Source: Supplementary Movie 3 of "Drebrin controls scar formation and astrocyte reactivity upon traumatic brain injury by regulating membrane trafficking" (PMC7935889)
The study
The authors injure mouse brain with a needle, or scratch layers of cultured mouse astrocytes with a pipette tip, and compare wild-type cells with cells lacking DBN. They ask what DBN does in the astrocyte response to injury, including in the actin cytoskeleton and in membrane trafficking.

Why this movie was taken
It follows one membrane-trafficking marker in living cultured cortical astrocytes after a scratch wound. The cells express GFP-RAB8A (green), a fluorescently tagged small GTPase that associates with internal membranes. There are four panels in a row: a wild-type cell (labelled DBN+/+), its 'Tubule Detection' image, a knockout cell (DBN-/-), and its 'Tubule Detection' image. The detection panels are the output of an automated Fiji macro, which draws detected GFP-RAB8A structures as thin black skeleton lines on white. Recording began 24 h after the scratch and lasted 30 min. No clock or scale bar is visible in the frames supplied, and the frame interval is not stated.

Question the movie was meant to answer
How is GFP-RAB8A arranged inside wounded astrocytes with and without DBN, and how does that arrangement behave over time?

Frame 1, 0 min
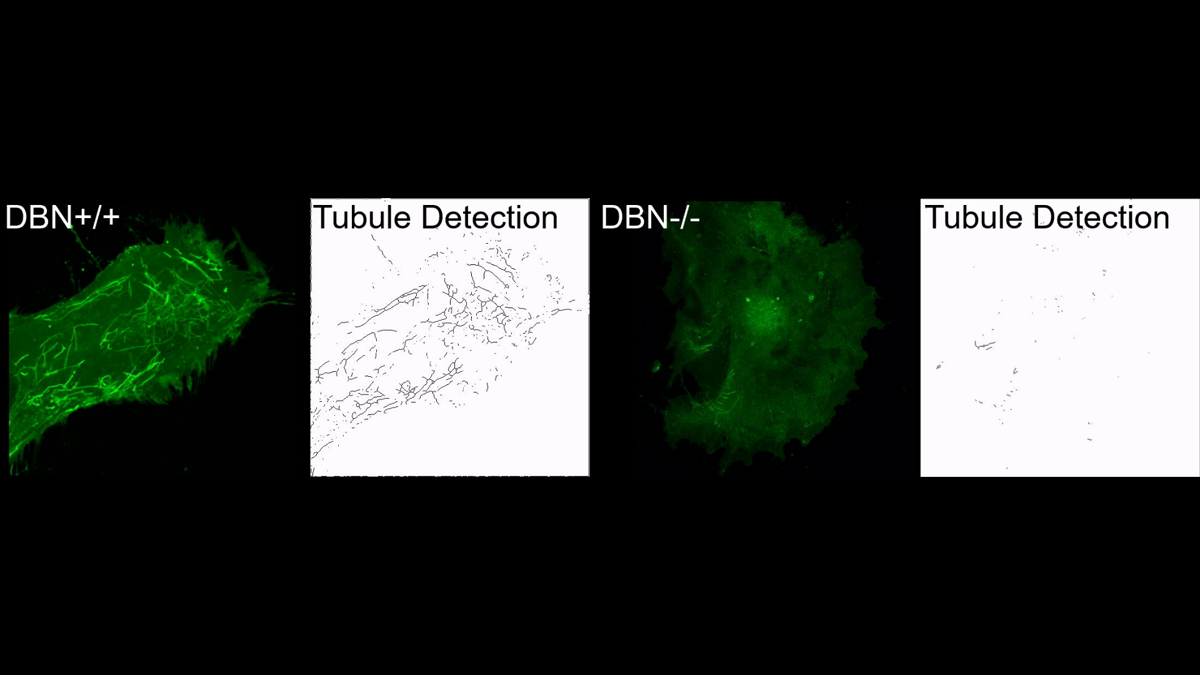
Astrocytes facing a wound reshape their actin and must deliver membrane and adhesion proteins to their surface, and RAB8A helps run that delivery. In other cells, this GTPase cycles between a soluble GDP-bound pool and a membrane-bound GTP form. On membranes it marks tubular recycling endosomes, which are drawn out along microtubules and return cargo such as integrins to the plasma membrane. Drebrin binds along the sides of actin filaments, so the comparison asks whether this tubular compartment depends on it.

A day after the scratch, the wild-type astrocyte holds much of its visible GFP-RAB8A on long tubules. Many run along the cell's long axis, and they give way to a shorter, more tangled set toward its spiky, broad end. The knockout astrocyte is well spread, yet its RAB8A is mostly diffuse, with a central haze, scattered puncta and a few small ring-like vesicles. It is not devoid of tubules: short, curved ones cluster beside its concave edge. The detected skeletons show the same contrast, although the knockout's dimmer signal could hide faint tubules.

Losing DBN may therefore impair tubule formation or stability, or RAB8A recruitment to membranes. One cell per genotype and a single time point cannot separate these.

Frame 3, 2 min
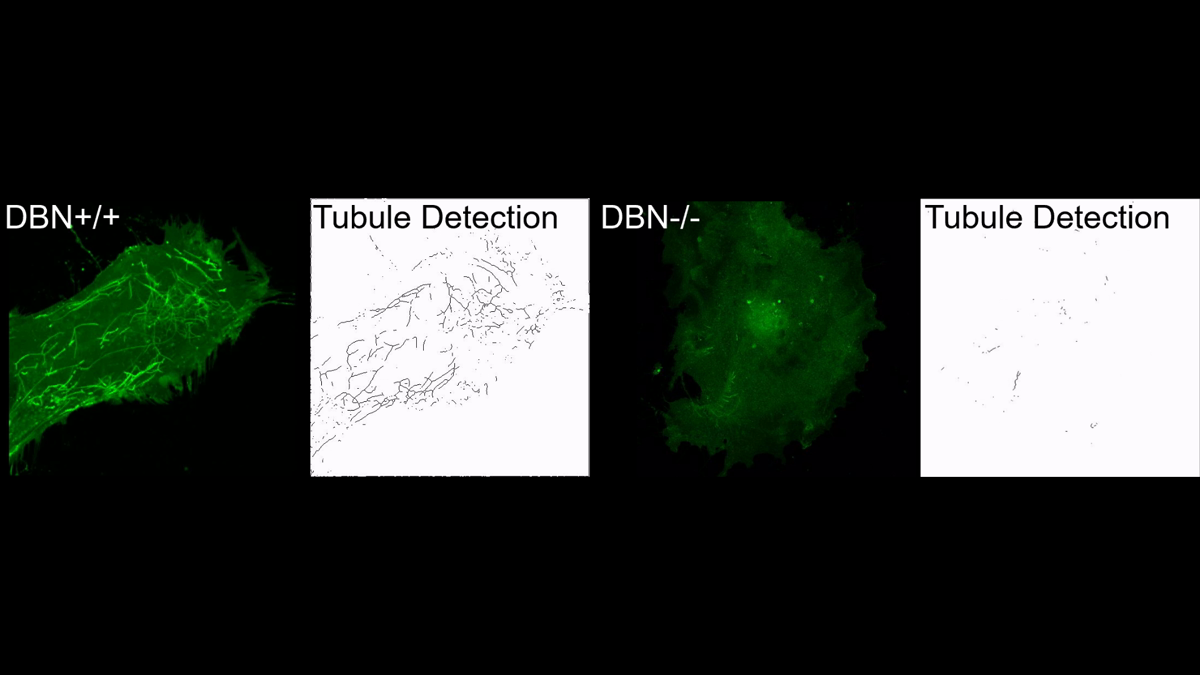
Over two minutes both astrocytes largely keep their RAB8A arrangement, so the genotype difference is not a momentary fluctuation. In the wild-type cell, the main long tubules and the tangled set near the broad end stay recognisable while finer branches shift. This suggests persistent membrane carriers, probably held along microtubules, that are being remodelled locally. After the first frame the detected skeletons no longer match the GFP-RAB8A image beside them, so changes in tubules are read from GFP-RAB8A alone.

The knockout cell's short tubules also persist, many lying side by side like comb teeth along the concave edge. Loss of DBN therefore does not make every tubule collapse within minutes, though none visibly lengthens into a wild-type-like array. The teeth lose contrast while the thin cytoplasm between comb and notch brightens, which fits a small focus shift better than RAB8A leaving the membranes. To one side of the central haze, a ring-like vesicle becomes a compact spot over the same two minutes. It may also be leaving focus, or shrinking as a macropinosome would.

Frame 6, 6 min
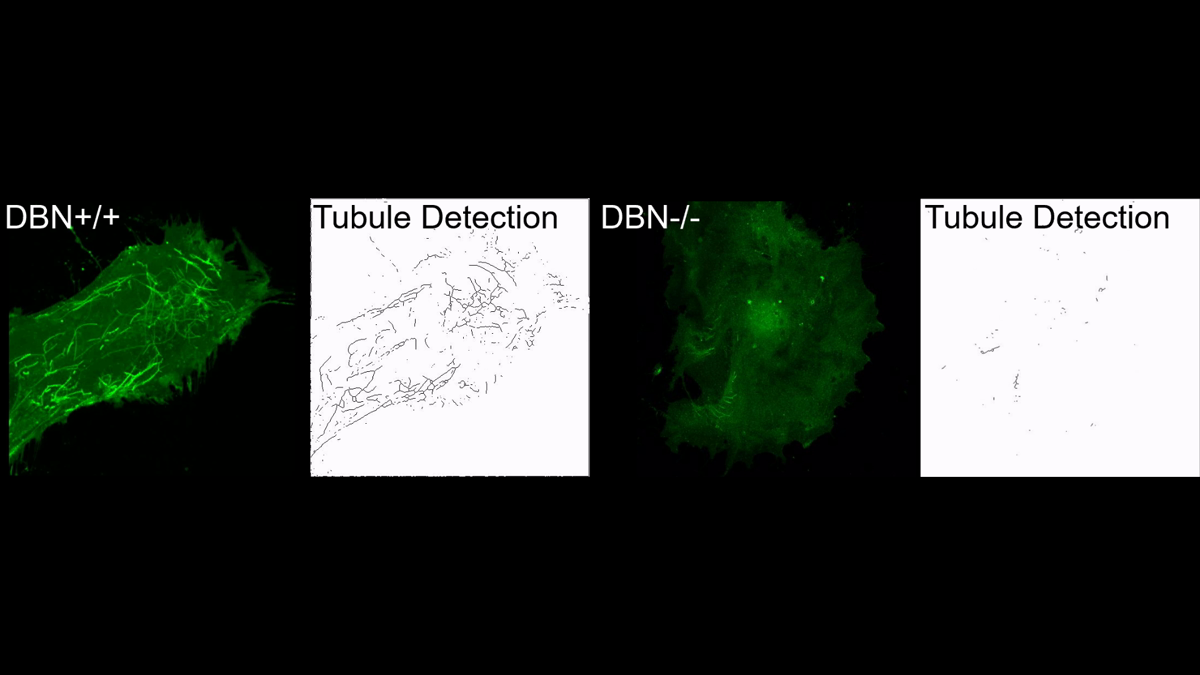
The knockout astrocyte still maintains a small set of RAB8A tubules, but extends no long network from them. Beside the concave edge, the comb-like tubules look crisper by 6 min, while the looping tubule around them at 2 min is no longer distinct. The cytoplasm between comb and notch darkens again, reversing part of its brightening by 2 min, so a returning focal plane probably explains these shared changes better than the cell thinning. Some "teeth" could still be membrane folds pulled across that boundary by tension rather than recycling tubules.

The vesicle beside the central haze shows as a ring again in the same place, so its earlier compaction was more likely a focus change than shrinkage. A second vesicle, farther from the haze, has grown brighter with RAB8A, and by 6 min a very faint strand runs from it toward the ring. If this is a tubule, a cell without DBN can still draw one out from an organelle.

The wild-type cell keeps its main tubules while fine branches shift, so the genotype contrast persists.

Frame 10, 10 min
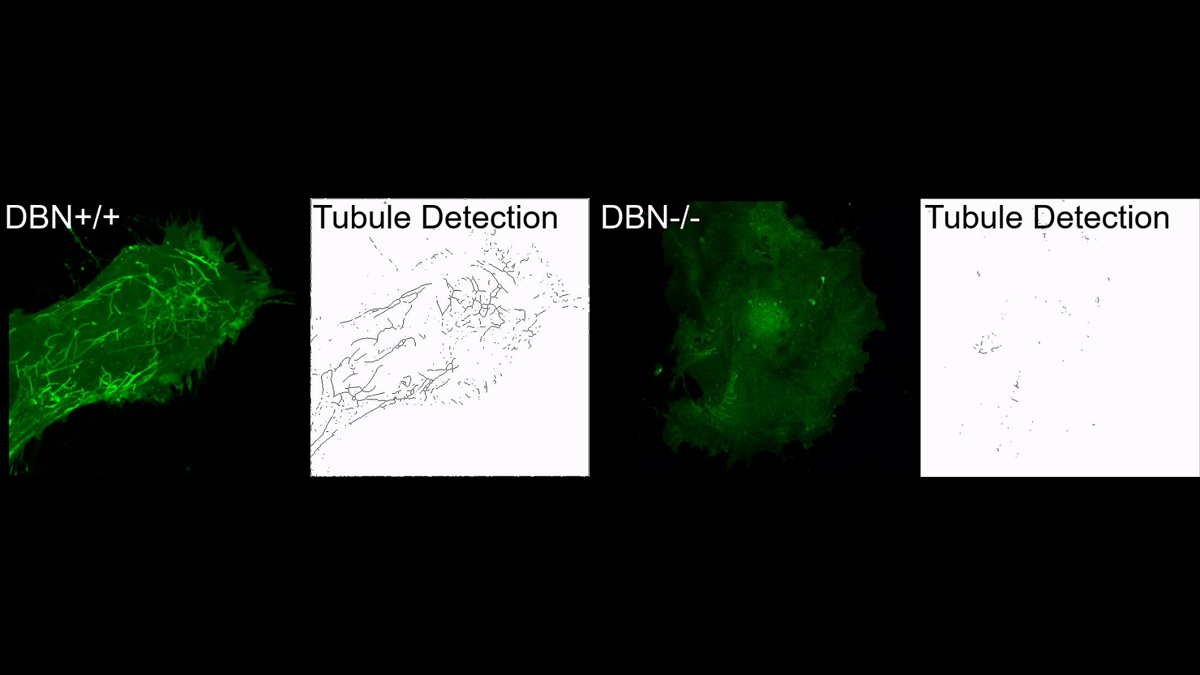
The wild-type astrocyte keeps remodelling its RAB8A tubules without losing the network. Along its lower flank, tubules shift and regroup between 6 and 10 min, but as much of the flank is occupied by tubules as before, and long tubules nearer the opposite flank remain prominent. Tubules are probably extending, bending and sliding along microtubules as membrane is redistributed, though fission or transport cannot be resolved at this spacing.

The knockout astrocyte is quieter. Its comb keeps almost the same spacing and shape for four minutes, so these are anchored structures, which fits tension-held membrane folds somewhat better than mobile recycling carriers. Two bright puncta flanking the central haze fade within about a minute, perhaps by moving, losing RAB8A or leaving focus. The nearby ring compacts and reopens.

The strand between the ring and the brighter vesicle beyond it is still there at 7 to 10 min, and looks forked near the ring. It lasts for minutes in nearly the same place, so it is probably a thin membrane tubule, though still faint. No long network forms.

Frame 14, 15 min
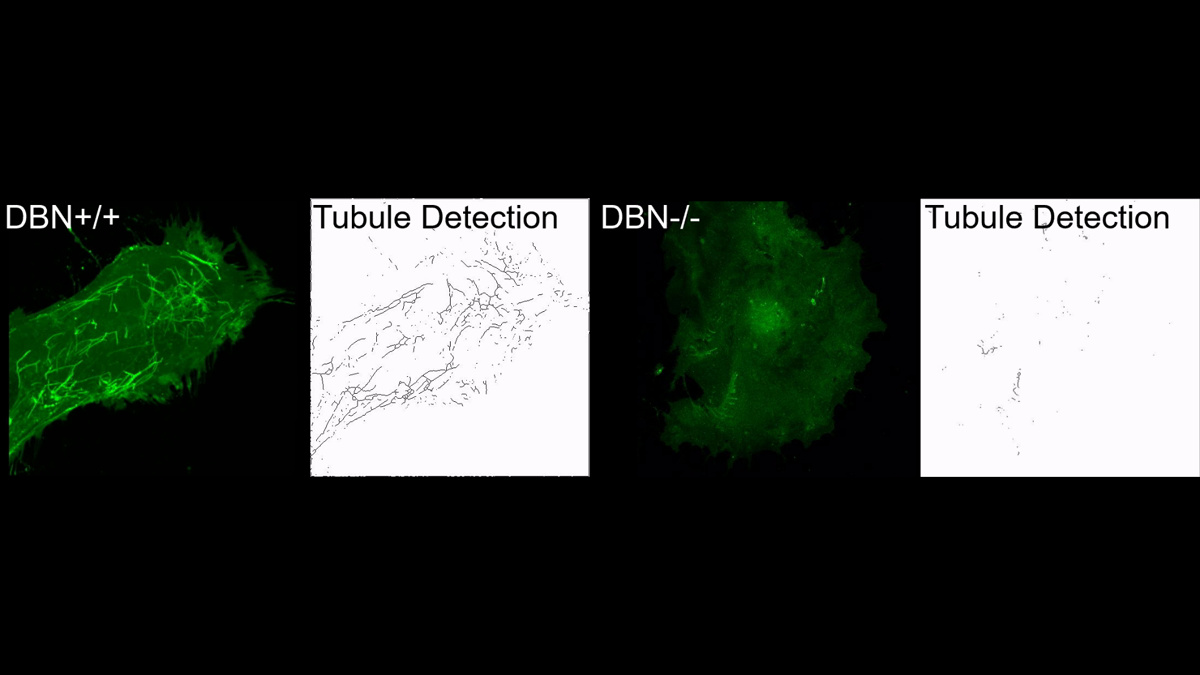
The knockout astrocyte now builds a clear RAB8A tubule from the vesicle lying beyond its ring. The faint strand becomes a bright, straight stalk at 13 to 14 min, pointing from that vesicle toward the ring, and by 15 min it bends and nearly reaches it. RAB8A falls on the outer vesicle as the stalk brightens, so membrane is probably being drawn out of the vesicle into the tubule, perhaps by a motor on a microtubule. The ring, now an oval body, brightens too. This cell can therefore still concentrate RAB8A on membranes and extend a tubule, which argues against a complete block of recruitment or of tubulation. The comb stays anchored, with only small changes in individual teeth.

The wild-type astrocyte turns its RAB8A network over in place: new arrangements replace old ones while the overall amount of tubule stays similar. About 70% of the places occupied by tubules at the start are still occupied at 15 min in the tangle near the broad end and along the upper margin. The lower flank keeps its bright tubules in a changed layout. Neither microtubules nor cargo is labelled.

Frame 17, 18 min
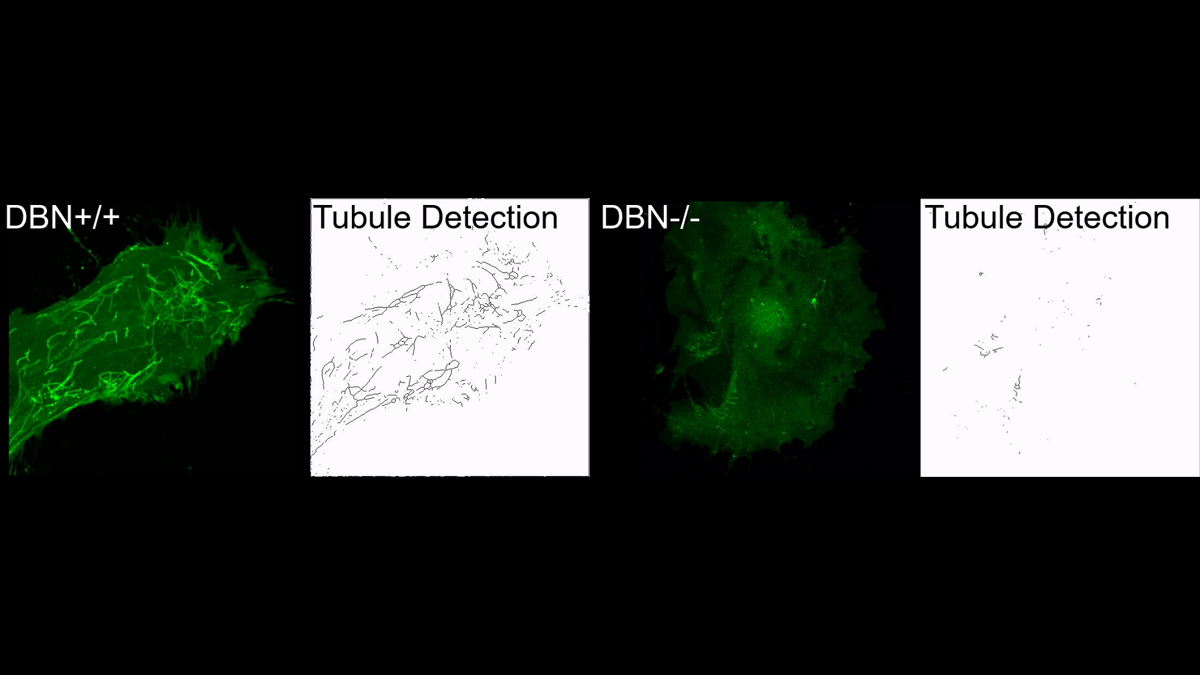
The knockout astrocyte joins two RAB8A organelles by a tubule and then loses the link. The stalk from the outer vesicle reaches the body beside the central haze at 16 to 17 min, making one continuous tubule. At 18 min it is faint and broken, the outer vesicle is two dim spots, and the bright body bears only short projections. RAB8A rose on this body as it fell on the outer vesicle, so membrane may have passed between them or the tubule may have been reeled in, but nothing here reports transfer.

The connection could be followed as a faint strand from 6 min, so this cell without DBN both started a tubule and held it for about eleven minutes. It still did not grow into a network, and one event cannot show how often tubules form. A focus shift at 18 min, when much of the cytoplasm darkens and the tubules across the notch sharpen into a denser tangle, may exaggerate the loss. The comb stays anchored.

The wild-type astrocyte keeps long tubules along both flanks while finer branches rearrange. Its difference from the knockout is less the survival of any single tubule than the number present at once.

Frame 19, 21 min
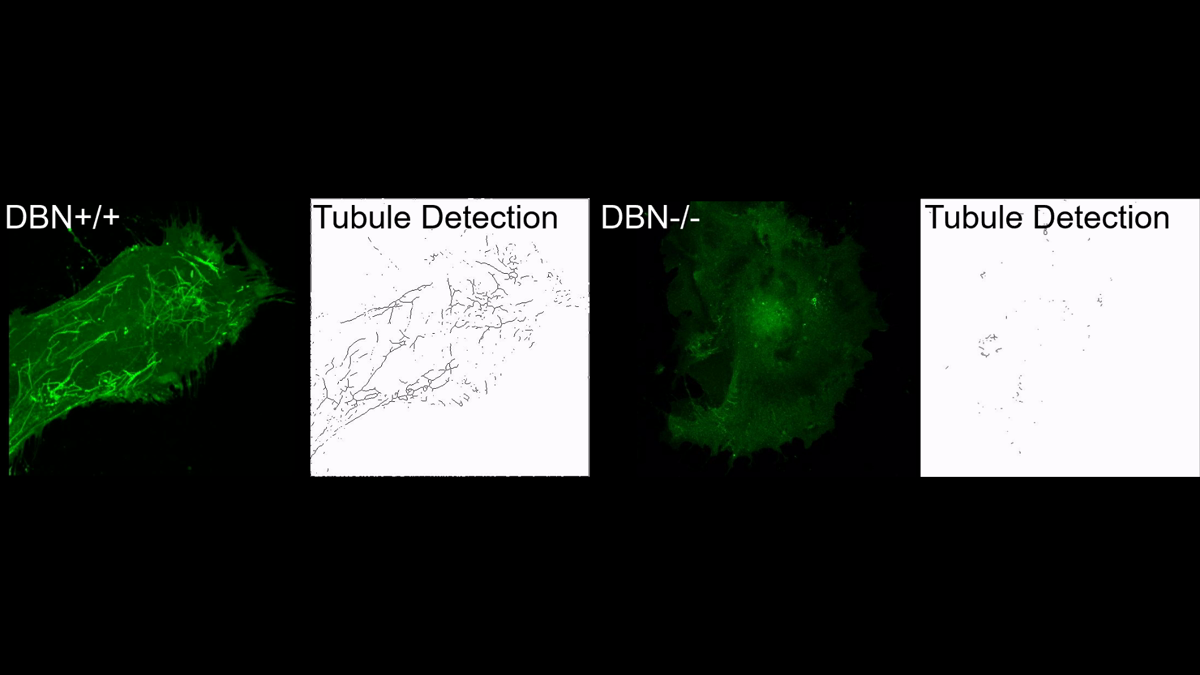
The knockout astrocyte keeps RAB8A on one organelle but does not rebuild a tubule from it. The compact body beside the central haze opens into a small ring by 20 min and remains one at 21, with a short string of membrane below it. On its other side only faint spots remain near it, and two separate dim spots mark where the outer vesicle was. RAB8A therefore still coats a vesicle's limiting membrane after the long connection has gone. Whether that tubule retracted, broke or left focus remains open.

The comb's teeth stay in place with little change in contrast, and the tubules across the notch persist as a tight tangle, so the focus-like change at 18 min did not disturb these anchored sets.

In the wild-type astrocyte, two long tubules lying side by side in mid-cell draw together and brighten into one bundle by 21 min. They may be sliding along neighbouring microtubules or aligning after bending. The amount of tubule stays high, while its layout along the lower flank has largely been replaced since the start.

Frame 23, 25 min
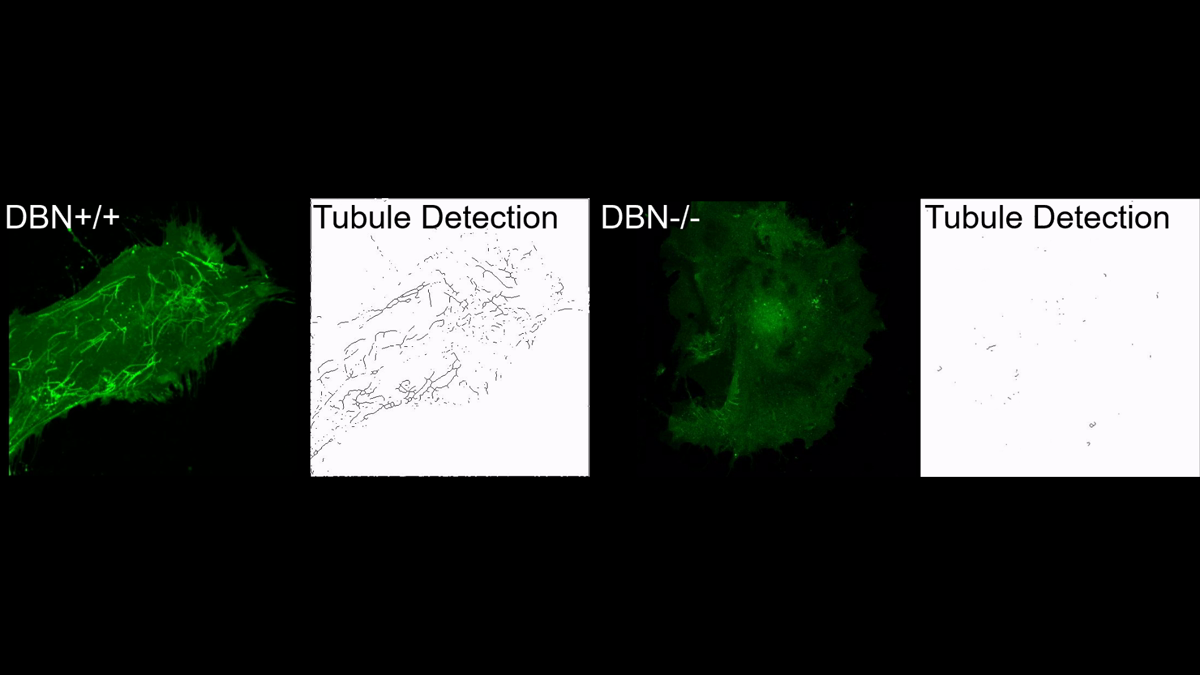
The knockout astrocyte now breaks up its one prominent RAB8A organelle instead of drawing a new long tubule from it. The ring beside the central haze holds through 23 min, turns irregular at 24 and is a loose cluster of small spots and stubs by 25. The total RAB8A there has barely fallen, so its membrane is spreading into smaller pieces rather than losing the GTPase. The vesicle may be fragmenting into small carriers, or collapsing and tilting as its neighbours gather; single fission events are not resolved.

The comb's teeth and the tubules across the notch persist at 25 min.

In the wild-type astrocyte, a group of bright RAB8A puncta appears in mid-cell beside the tangle. Only about three are distinct at 22 min, eleven at 24 and thirteen at 25. They may be small carriers released from tubules or newly arrived vesicles, although tubules turning end-on or a focus change would look similar. Nearby, the bundle drawn together at 21 min bends at 24 and is shorter and branched by 25, while long tubules remain along both flanks. Individual links are therefore short-lived within a lasting network.

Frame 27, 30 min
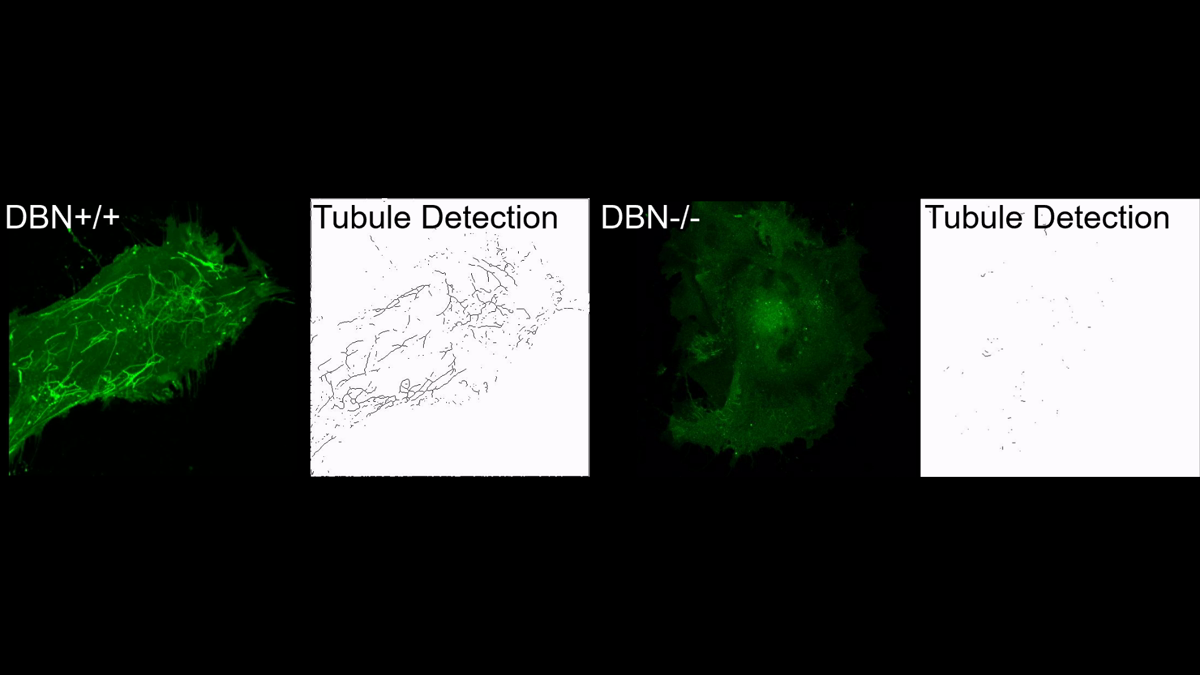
The knockout astrocyte finishes dispersing its one prominent RAB8A organelle. The cluster beside the central haze is still bright at 27 min, then loosens, and by 30 min is a faint patch of fine specks. This supports breakup into small carriers more than simple tilting of an intact ring, although RAB8A loss or defocus could add to the dimming. No long tubule grows from the remnants. The comb's teeth become fainter and fewer from 28 min, but they have faded and returned before, so loss is not established.

The wild-type astrocyte keeps its long tubules along both flanks, and the mid-cell puncta stay, at about 12 to 15 from 25 to 30 min. They are therefore not a single-frame flicker, but no fission is resolved and their source is unknown. At 30 min a thin tubule reaches from a short mid-cell branch toward the lower flank, so new extensions still form.

Over 30 minutes, this wild-type cell keeps renewing a dense tubular network, whereas the knockout makes few tubules, holds one for about eleven minutes and then loses it. That fits DBN supporting how many tubules form or how long they last, but one cell per genotype cannot separate these.

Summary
RAB8A is a small GTPase. In HeLa cells its active form, with the effector MICAL-L2, induces tubular recycling endosomes (PMC8113518), and in reactive astrocytes DBN is reported to support trafficking routes that redistribute β1-integrin (PMC12313004). A day after the scratch, the wild-type astrocyte holds RAB8A on long tubules along both flanks and in a tangle near its broad end. Over 30 min it renews this network without losing it. Long tubules by the upper margin keep their places best, the lower-flank layout is largely replaced by 21 min, and a group of puncta appears in mid-cell at 23–25 min and stays.

In the knockout, RAB8A stays mostly diffuse, with a central haze, puncta and short tubules. A comb of short processes along the concave edge persists for most of the movie. A faint strand between two vesicles, seen from 6 min, becomes a bright tubule at 13–15 and joins them at 16–17. It is broken at 18, and the remaining vesicle loosens into spots by 25 and specks by 30.

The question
The movie answers partly. It clearly shows the arrangement in these two cells: many long tubules in an enduring, remodelling network with DBN, and diffuse RAB8A with few short tubules without it. The GFP-RAB8A images show this at 0, 6, 15, 21 and 30 min. The detection panels support the difference in amount, but their frames run in a different order from the GFP-RAB8A and cannot be used for timing. RAB8A coats membranes in the knockout, and one tubule is traceable for about eleven minutes, so neither recruitment nor tubule formation is wholly blocked. Reduced formation and poor maintenance remain unseparated.

Neither drebrin nor actin is visible here. In the study's companion movies, knockout astrocytes grow long RAB8A tubules after cytochalasin D or the Arp2/3 inhibitor CK-666, but not visibly after the formin inhibitor SMIFH2. With CK-666, many run along labelled microtubules. Excess or misplaced branched actin therefore probably holds tubules back when DBN is missing. One cell per genotype, no rescue, unknown expression levels, the knockout's dimmer signal and focus shifts prevent a general or causal conclusion from this movie alone.

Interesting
1. The knockout's two vesicles become linked by a tubule, RAB8A rises on one as it falls on the other, and the brighter one then disperses by 30 min. Membrane may pass between them before fragmentation. Confidence is high for the link, moderate for dispersal because focus shifts at 18 min, and low for transfer and identity. Test with dextran uptake, EEA1 or MICAL-L1 markers, photoactivation of one vesicle, and fast volumetric imaging of many cells, including DBN rescue.

2. The comb keeps its spacing for most of the movie, while wild-type fine branches shift. It could be membrane folds under tension or tubules anchored to adhesions. Confidence is high for persistence and low for cause, and its late fading may be focus. Test with a plasma-membrane dye, paxillin, electron microscopy and myosin II inhibition.

3. Round puncta in the wild-type mid-cell rise from about three at 22 min to thirteen at 25 and persist. Tubules may be releasing carriers, or the puncta may be arriving vesicles, end-on tubules or a light-induced response. Confidence is high for their appearance and low for cause. Test with fast confocal stacks, TIRF imaging of a pH-sensitive integrin cargo, and lower light doses.

